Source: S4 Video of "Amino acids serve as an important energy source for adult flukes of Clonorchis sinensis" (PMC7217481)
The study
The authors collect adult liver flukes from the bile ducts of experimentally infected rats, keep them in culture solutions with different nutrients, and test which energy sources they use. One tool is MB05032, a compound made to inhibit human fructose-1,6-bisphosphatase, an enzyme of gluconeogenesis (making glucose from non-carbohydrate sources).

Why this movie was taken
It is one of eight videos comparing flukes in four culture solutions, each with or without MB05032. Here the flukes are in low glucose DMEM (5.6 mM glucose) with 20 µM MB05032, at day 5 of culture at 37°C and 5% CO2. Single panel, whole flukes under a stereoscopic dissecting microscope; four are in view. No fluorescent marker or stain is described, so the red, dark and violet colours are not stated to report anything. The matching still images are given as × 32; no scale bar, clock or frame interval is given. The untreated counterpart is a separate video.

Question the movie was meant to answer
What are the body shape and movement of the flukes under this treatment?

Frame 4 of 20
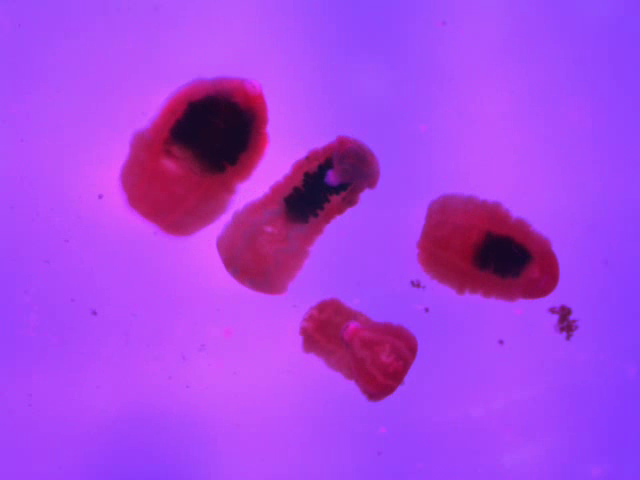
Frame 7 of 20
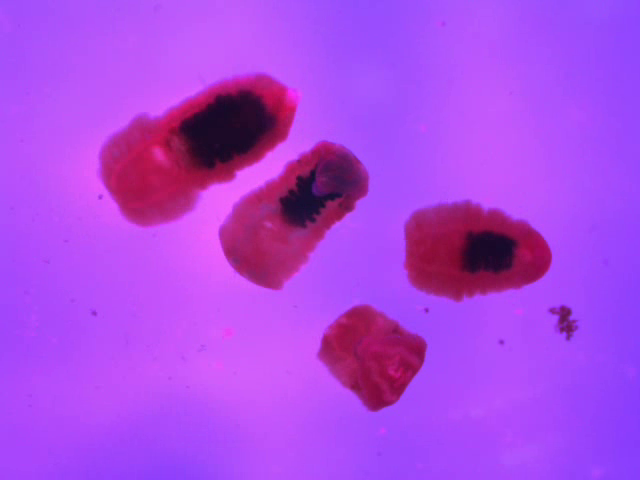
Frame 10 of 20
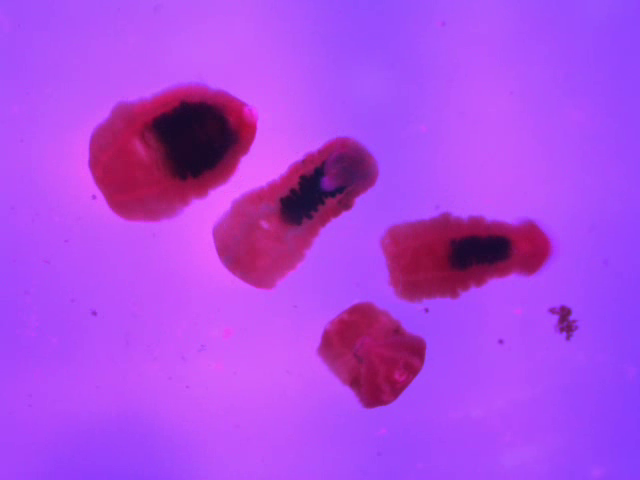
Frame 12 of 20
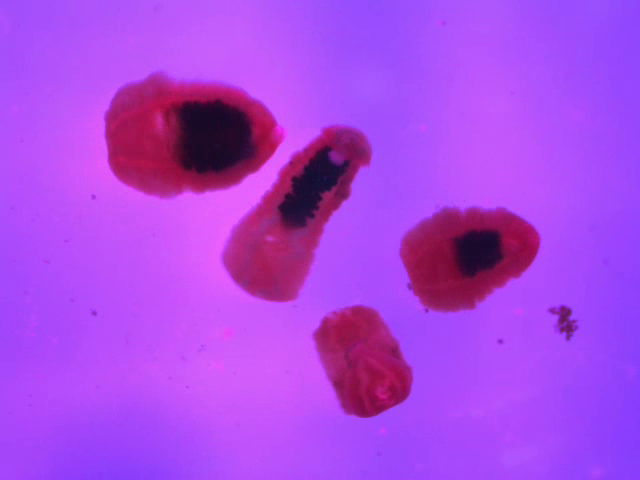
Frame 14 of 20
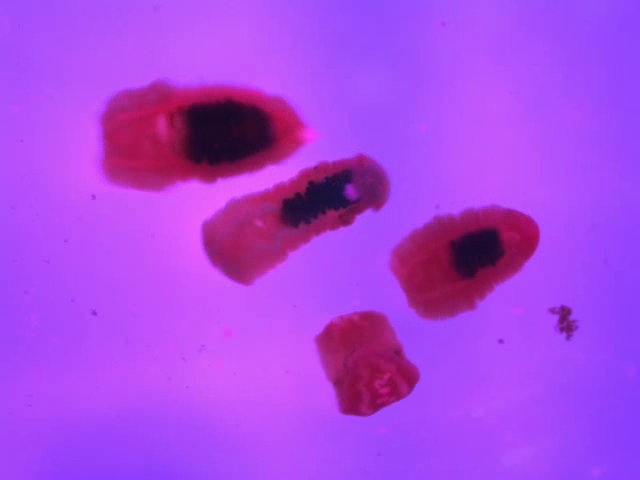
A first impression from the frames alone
Middle fluke alternates short and long on almost every successive frame, like a rhythmic contraction. The notes call this worm the less active one, cycling over a small range. In sequence its length nearly alternates: longer in frames 4, 6, 8, 10, 12, 14 and 16, shorter in frames 3, 5, 7, 9, 11, 13, 15 and 17. The order slips at 17-18, and it is long again at 19 and short at 20. Frames 10 and 16 are weaker extensions. Irregular writhing would not be expected to alternate this steadily. Flatworm body-wall muscle is under neuromuscular control, so a pacemaker-like drive is possible. A faster or slower rhythm aliased by the frame sampling would look the same. A persistent rhythm after five days with the drug would be a more informative readout than 'moving or not'.

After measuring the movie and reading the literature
One drugged fluke lengthens and shortens unusually regularly
In a 20-frame clip, one of four liver flukes kept five days with an inhibitor of sugar making is long on one frame and short on the next almost throughout, but with no clock and only this 1 clear case in 16 worms measured, it cannot be called a true rhythm generator.

One worm out of 16 measured shows this. There is no clock, so the test that would establish a rhythm, a spectrum of full-rate video, cannot be run.

The first reader saw the middle of four drug-treated Clonorchis adults switching between long and short on nearly every frame. The pixels bear this out. Over frames 3-16 its length runs 172, 204, 174, 191, 177, 210, 181, 198, 183, 210, 181, 212, 181, 205 px, every even frame longer than every odd one; 17 and 18 are equal, then 19 is long and 20 shorter. Width separates just as cleanly in the opposite sense. There are 17 turning points of 18 possible, with three thresholds and two length measures. Debris stays still and no frame is repeated, so this is change of body shape, not imaging. A thresholded uterus length did not confirm it (r=0.25).

How surprising is it? Shuffling this worm's lengths gives p of about 0.001-0.004, but the chance that some worm among 16 would do this is 4-6%. None of 12 worms in five other movies, treated or untreated, does so: 10-14 turning points each. The clips therefore give no sign of a drug or species feature. The bottom fluke alternates weakly, often long on the same frames (r=0.54; p=0.01, or about 0.06 over six pairs); a common disturbance or coincidence could explain that. The other two flukes do not join in.

The simplest account, by inference, is ordinary elongation and shortening whose cycle lies near two frame intervals. Simulation shows that a two-frame cycle with 5-10% jitter usually gives this pattern; a tighter cycle of 0.67 frame also can, and random writhing does so rarely. Period, pacemaker and neural control are untested, so the verdict on mechanism is 'cannot tell'.

The source paper describes 'continuous muscle contraction and expansion' in untreated flukes and reduced, stiff activity with MB05032. Fig 8F is a still of these same four worms. Treated worms had low glucose at day 5 (Fig 6B) and a median survival of 7.0 days. I found no length trace or rhythm. The nearest paper I opened counts repeated shortening and elongation in schistosome larvae and tests serotonin on it; contraction waves define normal motility in juvenile Fasciola. What is left as new is regularity in one adult Clonorchis, at marginal significance. Clocked video of treated and untreated worms would settle it.

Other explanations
1. Chance run in irregular writhing sampled slowly, about 25%. For: look-elsewhere 0.04-0.06, chosen by eye, most worms irregular. Against: nominal p 0.001-0.004 and full separation over 14 frames.
2. Faster rhythm aliased by sampling: a variant of the cyclic reading, not an alternative to it. A cycle of 0.67 frame gives at least 17 flips in 89% of runs without jitter, 29% at CV 0.1, 3% at CV 0.2. Cannot be excluded without a clock, but needs a tighter rhythm.
3. Shared outside stimulus (vibration, handling, capture routine), about 7%. For: the bottom worm tends to be long on the same frames (r=0.54, p=0.01 before counting pairs). Against: debris does not move, top and right worms do not follow. Debris may be stuck to the dish.
4. Imaging or segmentation artefact, about 2%. Against: three thresholds, two length measures, width, still debris, no repeated frames, visible by eye.
5. Drug-specific rhythm, about 1%. Against: 0 of 8 worms in the other three treated movies (S2, S6, S8) and 1 clear case of 4 here.

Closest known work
Nearest: PMC3894222 (opened): Schistosoma mansoni schistosomulae move by 'repeated shortening and elongation of the body', counted as length changes per minute, with serotonin agents tested on the rate. Same: length oscillation of a fluke as a motility readout, and the pharmacology the first reader proposes. Differs: species, larval stage, known frame rate (3 frames/s), a rate rather than regularity.
PMC4730779 (opened): juvenile Fasciola hepatica; normal motility defined as waves of circular muscle contraction from front to back, scored in 30 s videos. Differs: species, stage, no period in the passages read.
PMC6329057 (opened): Opisthorchis felineus, a close relative; adults scored on a 0-3 motility scale, no rhythm in the passages read.
PMC7217481 (source, opened): contraction and expansion described in words only.
PMC2919380 (not opened, abstract opening): neuropeptide-evoked contraction of schistosome muscle fibres.
Left as new: only the near-regular alternation in one adult Clonorchis under MB05032, at marginal significance.

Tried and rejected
Rejected: stage or camera jitter, duplicated frames, flicker, threshold choice. A slow beat between sampling and a strict clock is unlikely by inference: swings of 22 px before frame 17, zero at 17-18, 21 px at 19, and no comparable node in frames 3-16. 
Uninformative or against: uterus length (r=0.25, 13 flips). 
Suggestive only: synchrony with the bottom worm (r=0.54; p=0.01 keeping parity, about 0.06 over six pairs). 
Not possible: frame rate (only PNGs available), S5 and S7 (movie limit). 
Ten literature searches found no measured rhythm in adult Clonorchis; older organ-bath studies may lie outside this collection.

